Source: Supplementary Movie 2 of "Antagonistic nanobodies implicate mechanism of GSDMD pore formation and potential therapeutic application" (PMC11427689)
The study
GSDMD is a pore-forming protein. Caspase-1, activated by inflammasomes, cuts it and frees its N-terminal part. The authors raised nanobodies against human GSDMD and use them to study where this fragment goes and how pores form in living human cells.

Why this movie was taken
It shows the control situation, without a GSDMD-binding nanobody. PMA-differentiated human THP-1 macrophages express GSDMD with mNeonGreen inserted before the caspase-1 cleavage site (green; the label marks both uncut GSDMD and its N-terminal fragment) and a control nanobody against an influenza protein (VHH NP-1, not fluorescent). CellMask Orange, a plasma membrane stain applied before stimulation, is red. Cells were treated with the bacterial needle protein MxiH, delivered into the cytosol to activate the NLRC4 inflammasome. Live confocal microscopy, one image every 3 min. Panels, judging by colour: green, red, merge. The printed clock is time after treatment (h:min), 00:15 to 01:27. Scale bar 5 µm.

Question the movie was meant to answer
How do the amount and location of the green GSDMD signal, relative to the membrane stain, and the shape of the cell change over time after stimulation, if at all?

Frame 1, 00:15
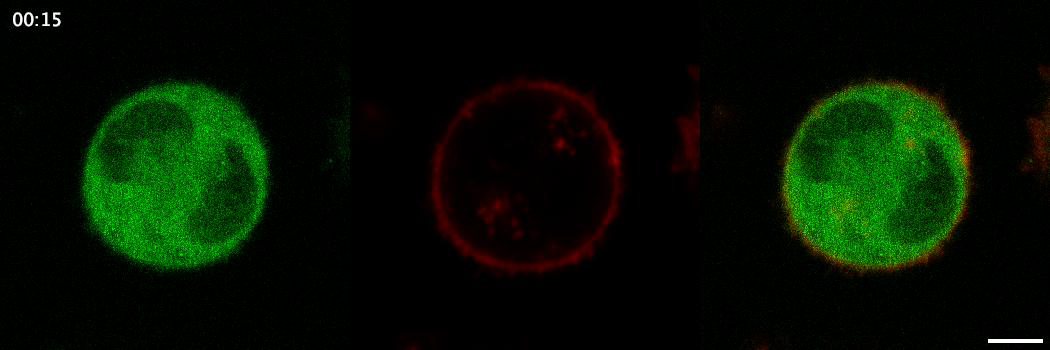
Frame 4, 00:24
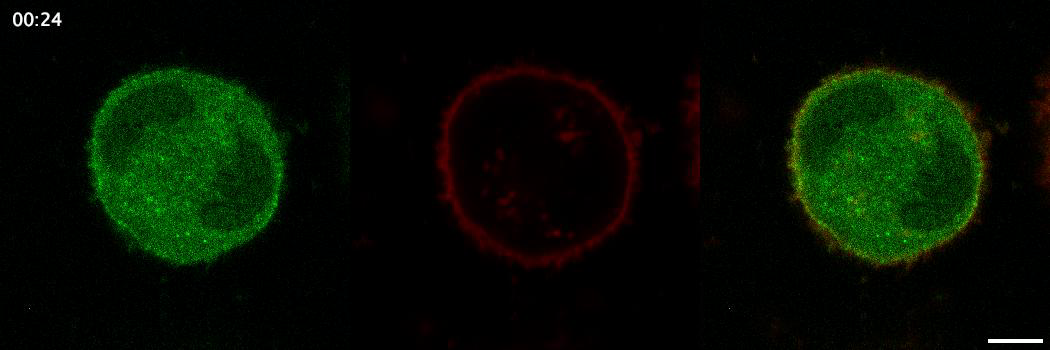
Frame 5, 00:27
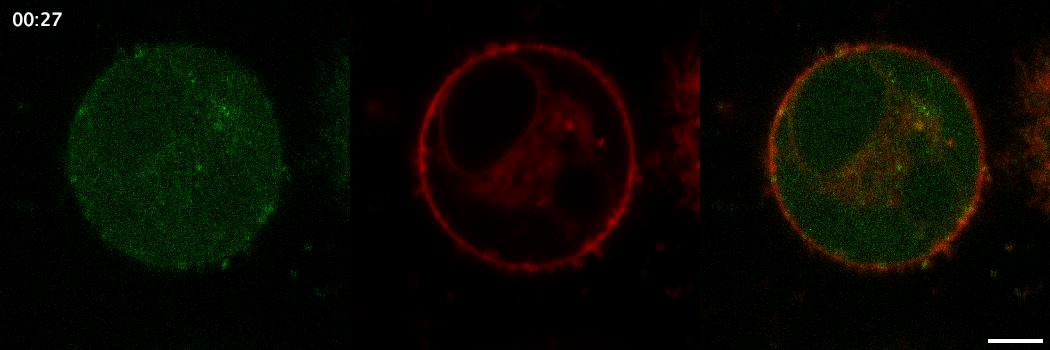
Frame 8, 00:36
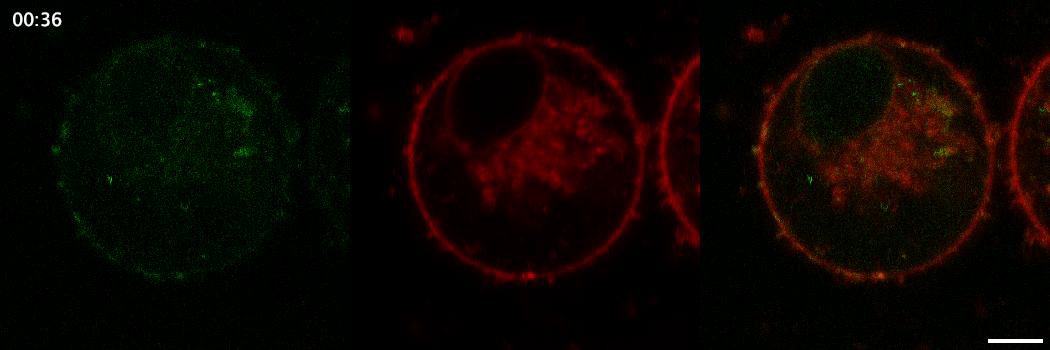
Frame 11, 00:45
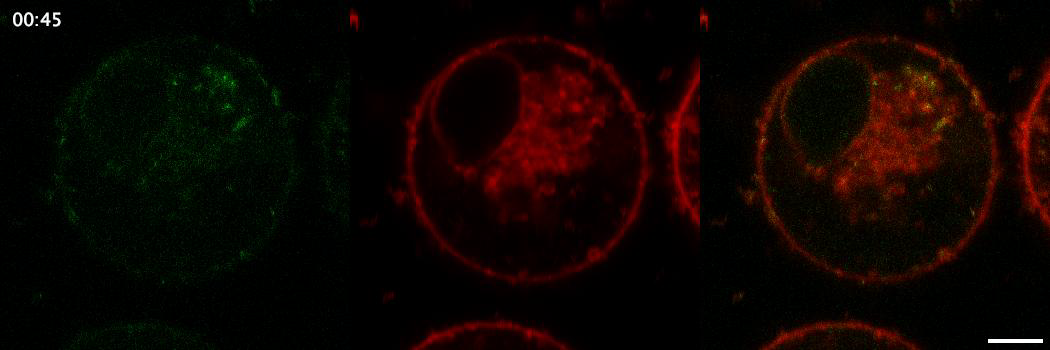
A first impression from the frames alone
Many small GSDMD puncta appear throughout the cytoplasm before the cell swells. Seen: at 15-21 min the cytosolic GSDMD is nearly uniform. At 24 min it holds many small bright puncta, most of them well away from the plasma membrane, while CellMask is still limited to the rim and a few endocytosed spots. Inference: freed N-terminal fragments may bind or cluster on internal membranes at least as early as any strong plasma membrane build-up. The puncta could also be dispersed pieces of the 21 min focus, aggregates, or autofluorescent granules uncovered as the cytosol dims. Organelle targeting by the fragment is reported in other work; its timing relative to plasma membrane failure would be the useful part here.

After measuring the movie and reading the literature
Internal gasdermin dots, but not before surface rise
In one dying human macrophage of two filmed, small dots of the pore-forming protein gasdermin D appear deep inside in the last image before the cell balloons, but in both cells the protein has by then also become relatively enriched at the cell surface, so the inside is not shown to come first.

What cannot be tested here comes first. Whether the dots are cleaved gasdermin D on internal membranes needs organelle markers and cleavage-resistant or untagged cells; these files have none. The test of order that could be run came out against internal priority.

The dots are real. In Movie 2 the detector finds 1, 0, 1 and 8 cytoplasmic peaks at 15, 18, 21 and 24 min, no negative peaks and no rise in the nuclei. They sit a median of about 4 µm from the edge. Spots of equal brightness inserted into the earlier frames were recovered 75-85% of the time, so dimming did not merely uncover them. The 8-against-2 comparison has P about 0.0008, but it is one cell and a threshold I chose.

They appear at the onset of change rather than clearly before it: area is up 11% and total green down 11% at 24 min, ahead of the large jump at 27 min. In Movie 1 they do not come before swelling: 6 peaks at frame 10 and 23 at frame 11, with frame 10 already enlarged by some 40%. So pre-ballooning dots are seen in 1 of 2 cells.

The surface is not late. Modelling green as a blurred cytosol edge plus a rim term, the rim term rises from 0.10 to 0.31 over frames 1-4 of Movie 2, and from about 0.11-0.16 to 0.36 at frame 9 of Movie 1, the last frame before swelling. That is 2 of 2 cells. In Movie 1 the rim rises before the dots; in Movie 2 they tie within 3 min, or the rim leads slightly. Ruffling may contribute, since signal just outside the rim rises too, and Movie 1 shows no distinct green peak.

Are the dots swallowed plasma membrane? At 24 min overlap with CellMask vesicles is 2 of 8 (4 of 14 at a lower threshold), not above a shift null but too few to exclude it; at 27 min it is 8 of 14 (P 0.006). By then CellMask has entered the cell, so late overlap does not prove uptake.

I infer fragment on internal membranes at about 50%; uptake, aggregation and scattering of the 21-min focus share most of the rest.

The paper reports internal green co-localising with CellMask and little at the plasma membrane (Figs 3A and 4). Figure S4 was unavailable. Rapid dual targeting in THP-1 cells is already published by fractionation (PMC9943860). What remains is single-cell timing, of modest interest, and the more consistent part of it is the brief surface enrichment, not the dots.

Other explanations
1. Internalised plasma membrane carrying GSDMD (the authors' title), about 17%. For: overlap with CellMask beyond a shift null at frame 5 (8 of 14, P 0.006) and Movie 1 frame 11 (17 of 23, P 0.002) and, at 3.5 SD, frame 10 (11 of 21, P 0.002). At frame 4 overlap is not significant (2 of 8, P 0.22; 4 of 14, P 0.15) but is about twice chance, so it is not excluded. Later overlap is weak evidence for uptake, because CellMask itself enters and stains internal membranes by frame 5.
2. Dispersal of the 21-min focus, about 13%. For: focus flux 12,697 against 12,489 summed over 8 puncta. Against: unequal apertures, one plane, some saturation, wide spread of puncta; no comparable deep focus detected in Movie 1 frames 5-9. Leaving the plane is simpler.
3. Aggregation, condensation or a tag effect during ionic change, about 14%. No control available.
4. Granules uncovered by dimming, about 4%. Injection speaks against it.
5. Noise or focus shift, about 2%. Similar CellMask vesicle pattern in frames 3 and 4.

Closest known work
Nearest: PMC9943860 (opened). PMA-differentiated THP-1 with nigericin: cleaved GSDMD goes rapidly to organelle and plasma membrane fractions; a tagged GSDMA/D chimera becomes punctate over mitochondria by 60 min in fixed cells. Same dual targeting; differs in bulk or fixed samples, stimulus and imaged gasdermin. What is left as new: only the frame-by-frame timing in live single cells, in 2 cells, with no organelle identity.
PMC6294780 (opened): lysosome and mitochondrial changes precede rupture in mouse macrophages imaged every 3 min; no GSDMD location in the passages read.
PMC12631165 (opened): review; gasdermins at organelles, mitochondrial permeabilisation 'likely preceding' plasma membrane permeabilisation.
PMC12501301 (opened): N-GSDMD with EEA1 after washout; fixed, later.
Not opened: PMC5682879, PMC6459836, PMC10611922 (search results only). Rathkey et al. 2017, live GSDMD imaging, is cited by PMC9943860 but was not reached, so prior live observation cannot be excluded.

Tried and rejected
Uncovering by dimming (injection, thinning) and pure noise: rejected. CellMask overlap at frame 4 by fixed base rate and by shift null: not significant, and frames 4 and 5 do not differ significantly either (Fisher P 0.20). Rim rise as blur alone: not sufficient under the edge-plus-line model. Measurements against this reading: rim before puncta in Movie 1; no green peak above 1.1 times inside in any of 8 sectors at Movie 1 frame 9; only 6 of 12 (Movie 2 frame 4) and 2 of 12 (Movie 1 frame 9) sectors have rim above inside; outside/inside ratio also rises; 3 peaks in Movie 1 frame 6 with no event, so the detector is not free of false positives. Discarded: a check autocorrelations (indexing error), a check counts (looser mask); first injection run crashed; rim fits late in Movie 1 are unreliable and frame 15 failed.

